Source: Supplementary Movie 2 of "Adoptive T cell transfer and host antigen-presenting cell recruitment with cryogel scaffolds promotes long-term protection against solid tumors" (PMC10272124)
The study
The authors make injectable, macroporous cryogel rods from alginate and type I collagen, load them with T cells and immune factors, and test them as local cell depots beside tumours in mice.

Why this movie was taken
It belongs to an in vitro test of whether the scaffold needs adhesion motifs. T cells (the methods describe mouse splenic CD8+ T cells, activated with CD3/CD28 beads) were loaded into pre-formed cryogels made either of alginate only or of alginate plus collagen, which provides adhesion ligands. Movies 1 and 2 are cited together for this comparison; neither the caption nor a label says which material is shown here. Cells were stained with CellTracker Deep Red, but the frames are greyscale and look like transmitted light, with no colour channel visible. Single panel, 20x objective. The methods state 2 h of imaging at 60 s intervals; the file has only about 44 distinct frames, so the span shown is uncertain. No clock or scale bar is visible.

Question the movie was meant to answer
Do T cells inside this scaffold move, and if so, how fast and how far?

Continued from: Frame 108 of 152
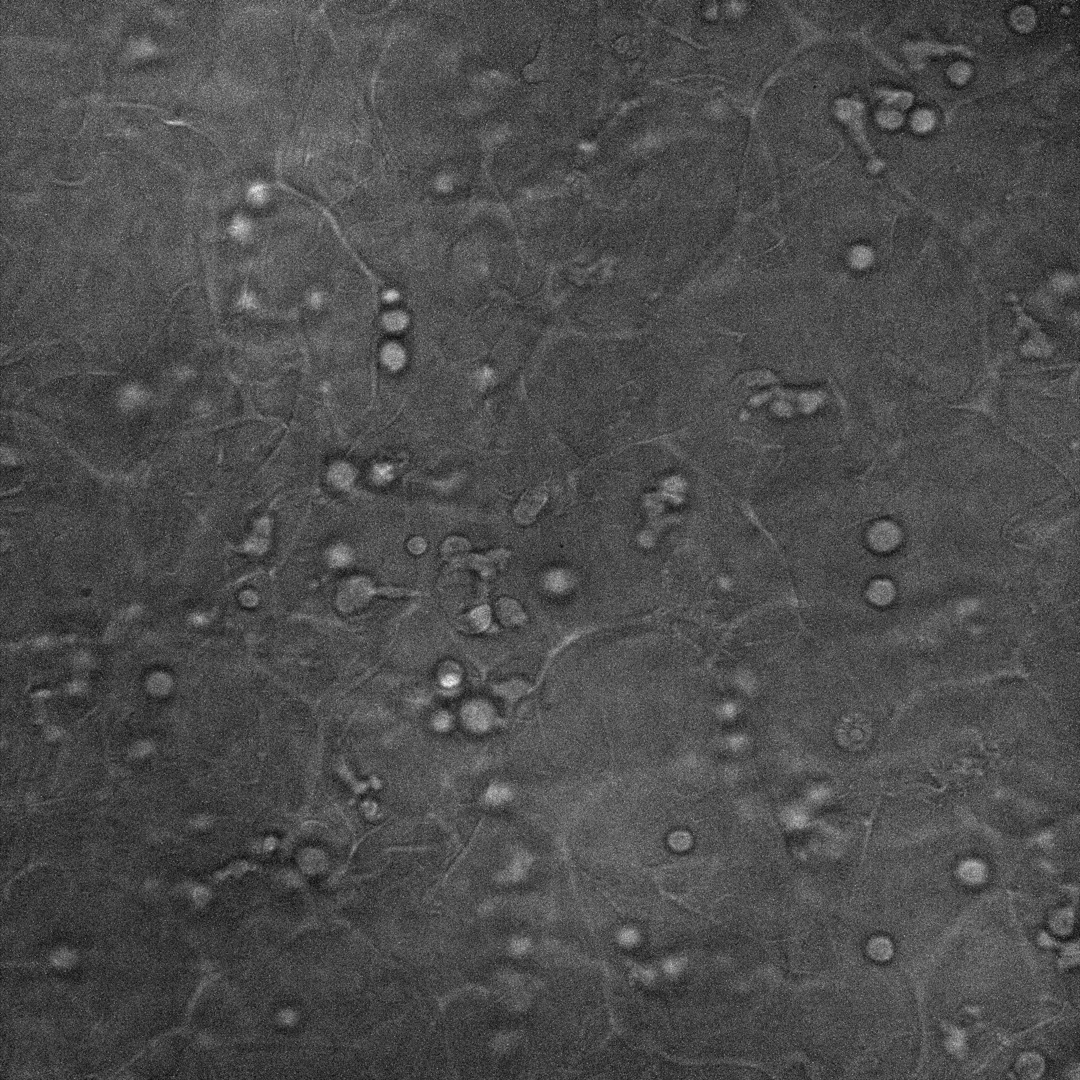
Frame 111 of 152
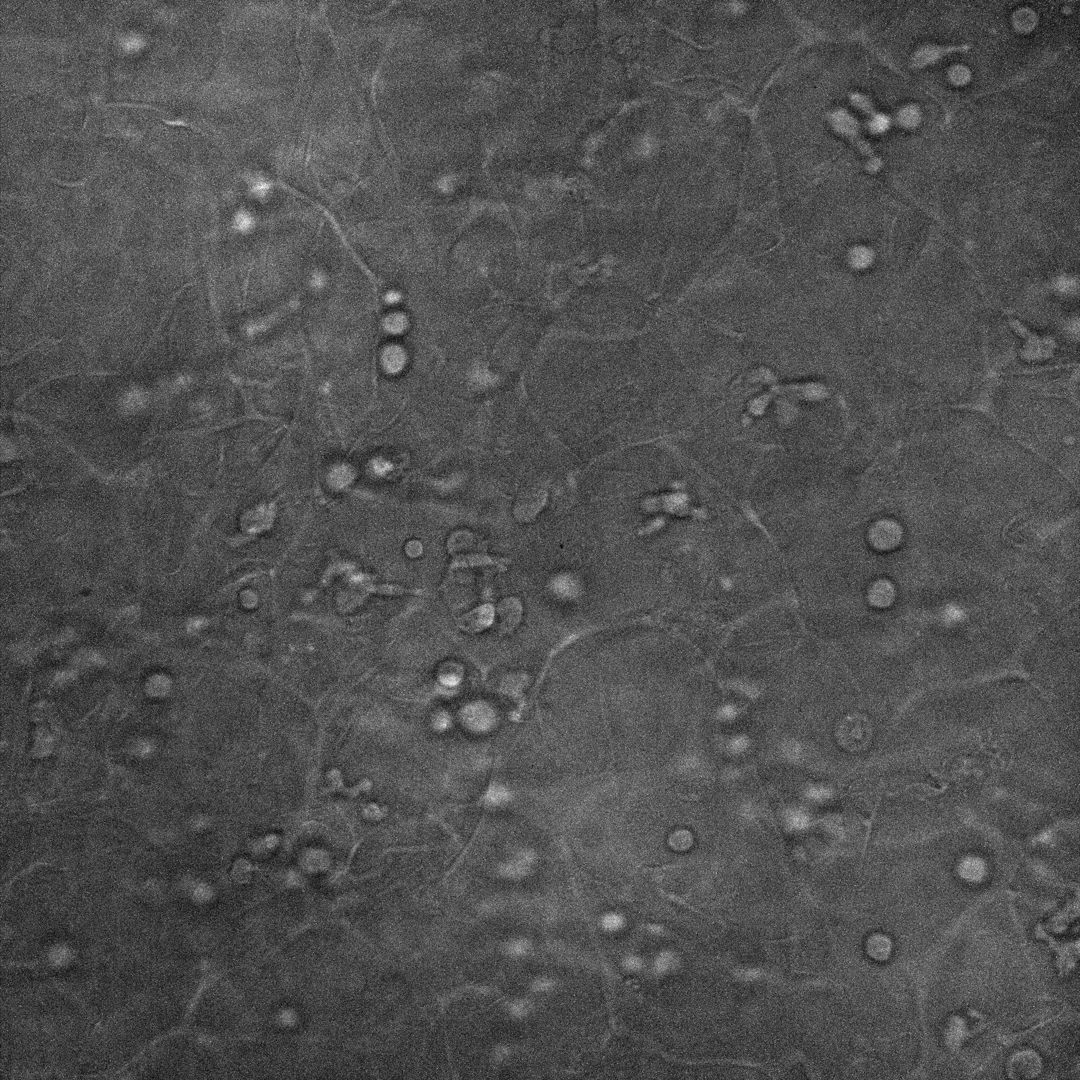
Over this brief interval the T cells remodel their shapes more than they travel, which suggests that protrusion and retraction turn over faster than productive steps. The two cell groups right of centre show this best: one changes from a lumpy mass into diverging, elongated arms, the other from an upright stack into a compact body with short fingers, and both stay in their pores. Near the lower left wall, an elongated cell appears to gather into a sphere, probably as cortical contraction outpaces actin protrusion.

Beside the pale, flat-looking cells in the centre, the rounded body becomes irregular while its thin process stays stretched, which supports anchorage. The blurred sphere just above is no longer distinct, and a ruffled form now overlaps that body, so the sphere may have polarised and crawled onto it; the irregular shape could therefore belong to two cells.

The top cluster tightens but keeps its bulb-tipped process. The vertical row and trio's remaining spheres stay quiet, so activity remains uneven.

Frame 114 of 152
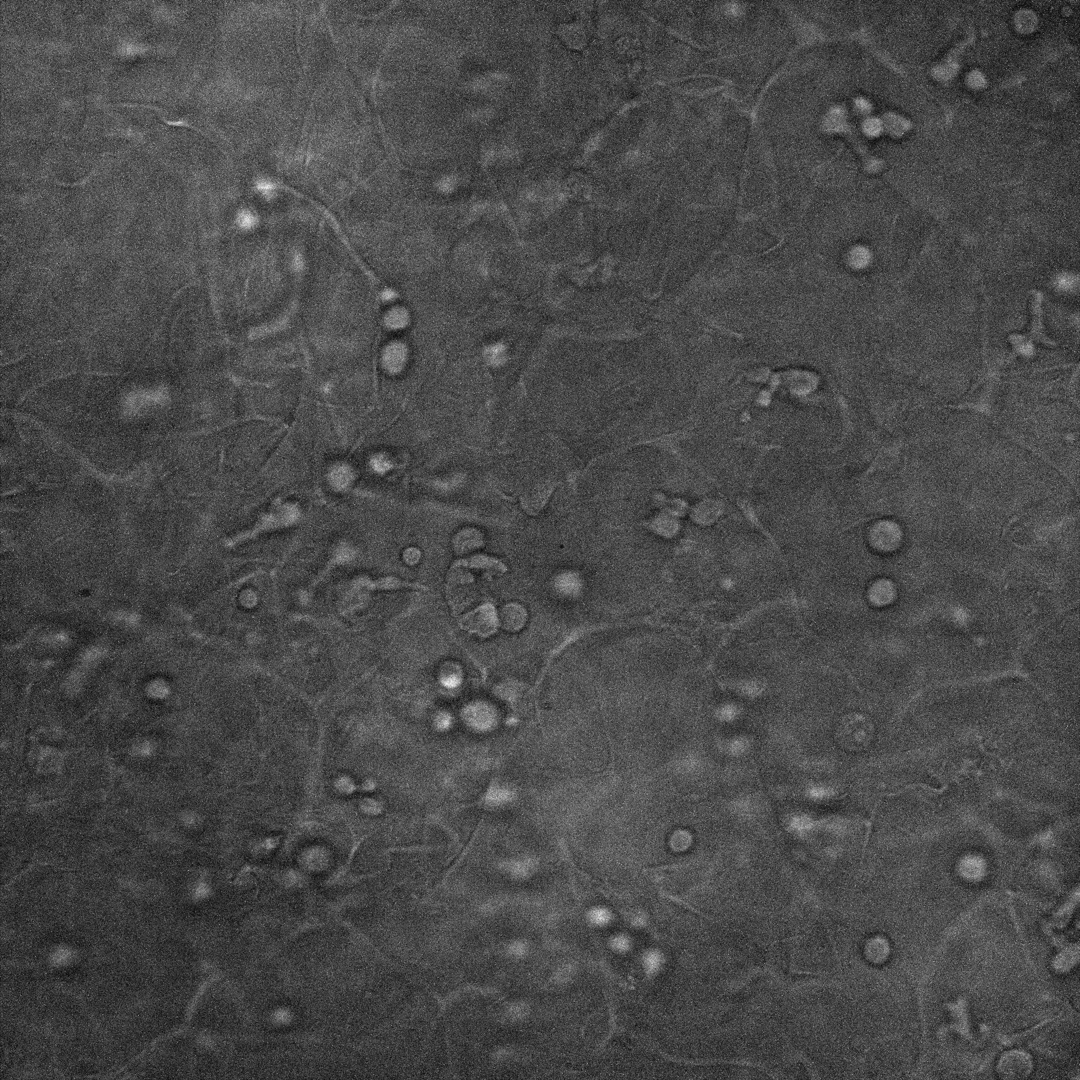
The T cells keep alternating between protrusion and rounding, and neighbours do so out of phase, so each cell probably sets its own rhythm instead of answering a shared signal. Right of centre, the fingered group relaxes into at least three smooth, rounded bodies, and the group with diverging arms pulls most of them into a larger oval. The oval cell beside the pale, flat-looking group in the centre also becomes a sphere. These retractions fit cortical contraction overtaking actin protrusion.

Meanwhile, the compact cell at left stretches into a tapered form, its tail now pointing away from the earlier attachment, and the one near the right edge draws out a long process. Left of the pale group, a blurred elongated cell now lies apart from the body with the anchored process, supporting the two-cell reading.

Near the top edge, a still-round cell shifts with its protruding neighbour, perhaps pushed or pulled along. The trio's remaining spheres and the granular cell stay quiet.

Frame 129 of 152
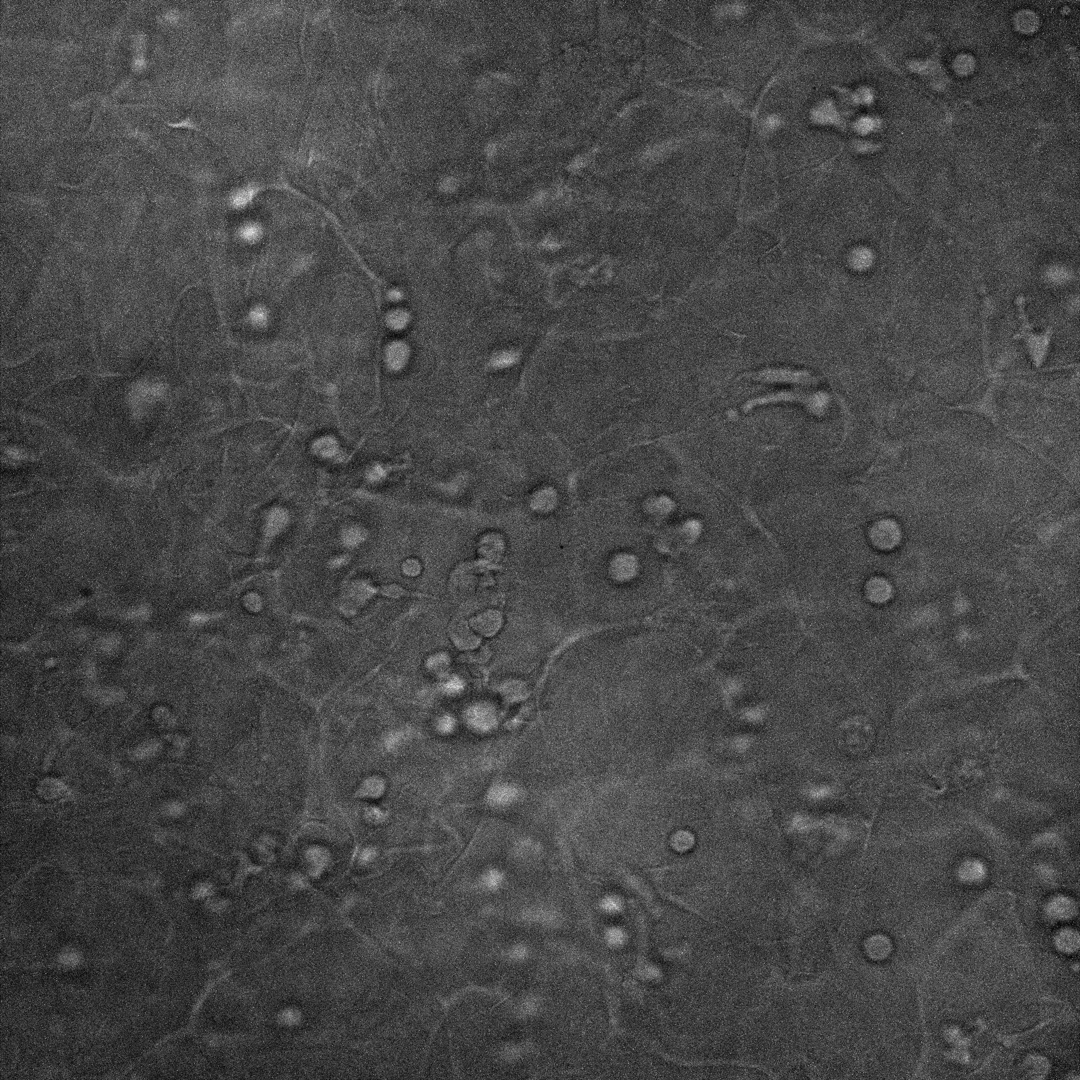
The T cells continue to cycle individually, and some now pattern their shape on the scaffold. In the upper group right of centre, the cells extend late in the interval into two long bodies running parallel to the curved lines around them, probably guided by the pore wall. The group below does the reverse, stretching into thin arms and then contracting into rounded bodies. A crescent-shaped cell beside the central pore also becomes a capsule and then a sphere in place.

The tapered cell at left retracts into a round body, then forms a new tail in a different direction, so its tail attachment can be released. In contrast, the process beside the pale, flat-looking cells in the centre stays stretched, probably still anchored.

A sphere right of those pale cells curves across its pore, ends about two diameters away and sharpens into focus, with no clear leading edge. Low-adhesion crawling or passive displacement could explain this. At lower left, the round cell that had tapered briefly before becomes irregular again and shifts about one diameter, so its rounding too was a pause. The trio's remaining spheres, vertical row and granular cell stay quiet.

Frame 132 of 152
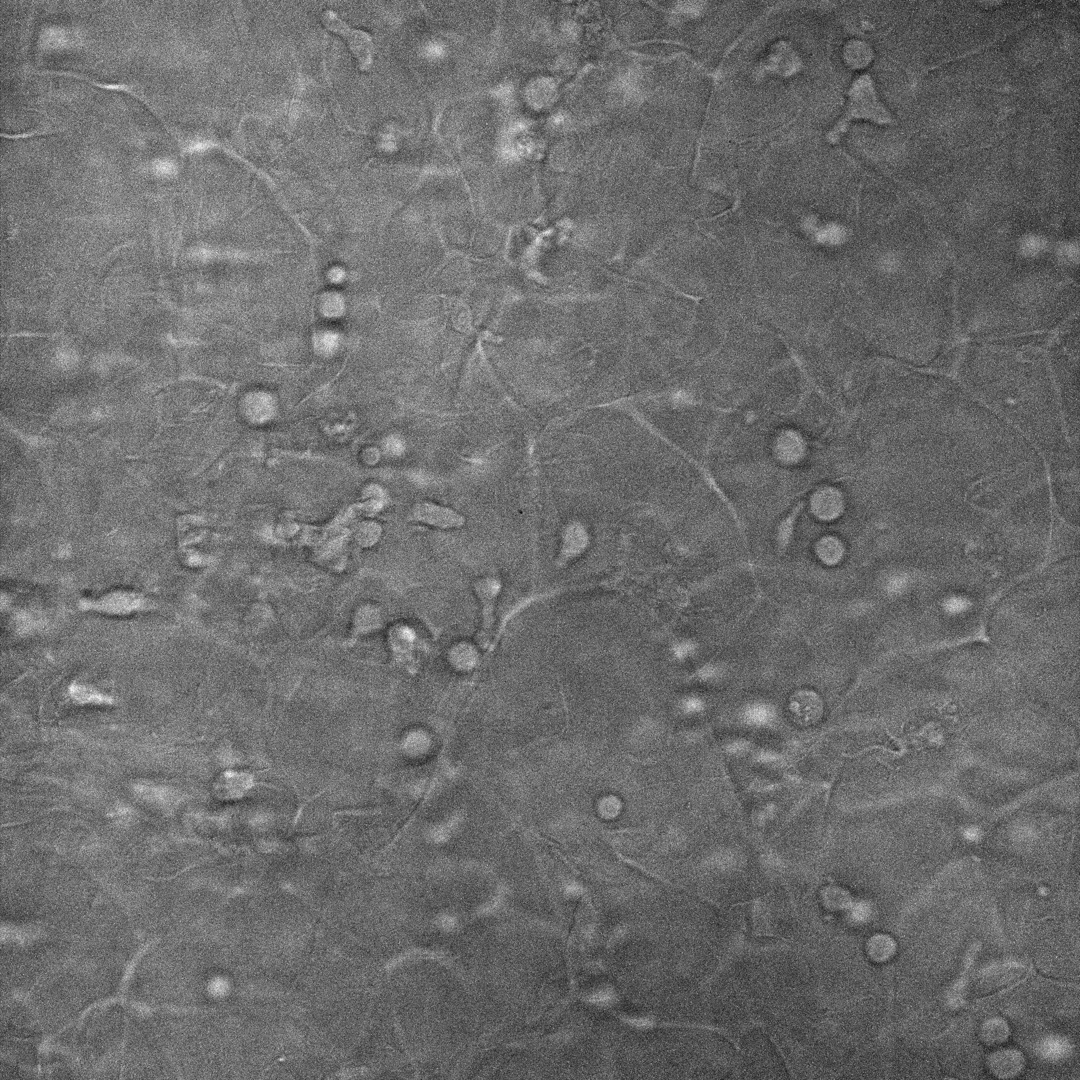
The T cells did not make this change: the recording has restarted. The gel walls and every cell are back in the arrangement of frame 1, with the trio's upper sphere, the elongated cell beside its two partners, the spindle, the wall-side tapered cell and the teardrop all restored at once. Independent crawlers could not reverse their histories together in a single step, so this displacement should not count as migration.

The restart offers a start-to-end comparison. Crawlers such as the trio's upper cell have redistributed by the end, while the granular cell, the trio's other two spheres and the small lone sphere keep nearly the same places relative to the gel. The vertical row ends within about one cell diameter of where it began and keeps its order. Motility therefore involves only part of the population over the recorded period, and the repeated scenes add no new evidence.

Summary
Activated T cells in this cryogel behave as individually timed crawlers. A cell breaks symmetry, extends a front (probably by actin polymerisation), and travels only if it gains traction and its rear releases. Contraction then probably rounds it up again. Elapsed time is uncertain, so events are given by frame number.

At frame 1, round and polarised cells coexist. By frame 17, an elongated cell beside the trio has crawled over three cell diameters to the granular cell, and a second cell has joined the teardrop in the central pore. By frame 53, a sphere beside the curved wall has become a wedge along it. Between frames 68 and 77, the trio's upper sphere polarises, leaves its partners and joins another crawler. The central pore's two cells part by frame 80, one rounds up, and by frame 108 it has crawled back to the other. From frames 108 to 129, shape cycling outpaces travel: cells stretch, round up and regroup within their pores, out of phase with neighbours. The vertical row (after an early shared slide), the granular cell and the trio's other two spheres remain largely passive. Frame 132 repeats frame 1, so the clip has restarted.

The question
The movie answers this partly. T cells do move: after allowing for drift, the trio's upper cell travels about two and a half cell diameters in three distinct images (frames 68–77), and the early traveller more than three between frames 1 and 17. Others reshape almost in place, and some stay passive, so motility is uneven.

Speed is not measurable without a clock or scale. The fastest steps cover slightly more than one cell diameter per distinct image. If cells are about 10 µm across and images are 60 s apart, that is roughly 12 µm per minute; if the 43 distinct images span 2 h, about 4. Movement in depth hides some distance. In the companion movie some cells also change place and shape, so motility is not confined to one of the two gels; because neither is labelled, the pair cannot show here how much collagen ligands help.

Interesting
First, immobility may be a temporary state. The trio's upper cell starts crawling after a long quiet period (frames 68–77), and the central pore cell and a lower left cell resume after rounding up (frames 92–108 and 120–129). I am fairly confident of the switch, but not of its cause. Longer 3D tracking with an F-actin reporter could measure switching rates; calcium imaging could look for a trigger.

Second, some cells keep a tail tip held while the body swings or contracts: the left spindle until its release near frame 108, the process beside the pale central cells (frames 98–129), and the top cluster's bulb-tipped process, which ends at nearly the same spot twice (frames 59–68 and 98–117). Rear release may limit travel. Confidence is moderate, because pinching in the mesh could look the same. Integrin blockade and ROCK inhibition, compared in both gels, could separate adhesion, trapping and contractility.

Third, crawlers meet and linger together (the trio's cell and its partner from frame 77), a pair parts and reunites (frames 80–108), and the top cluster repeatedly loosens and regroups. This could reflect LFA-1/ICAM-1 adhesion (PMC6143661), local attraction or shared pores. Confidence in a specific attraction is low. LFA-1 blockade, chemokine-receptor inhibition and comparing encounters with simulations in the mapped pore geometry would test these.

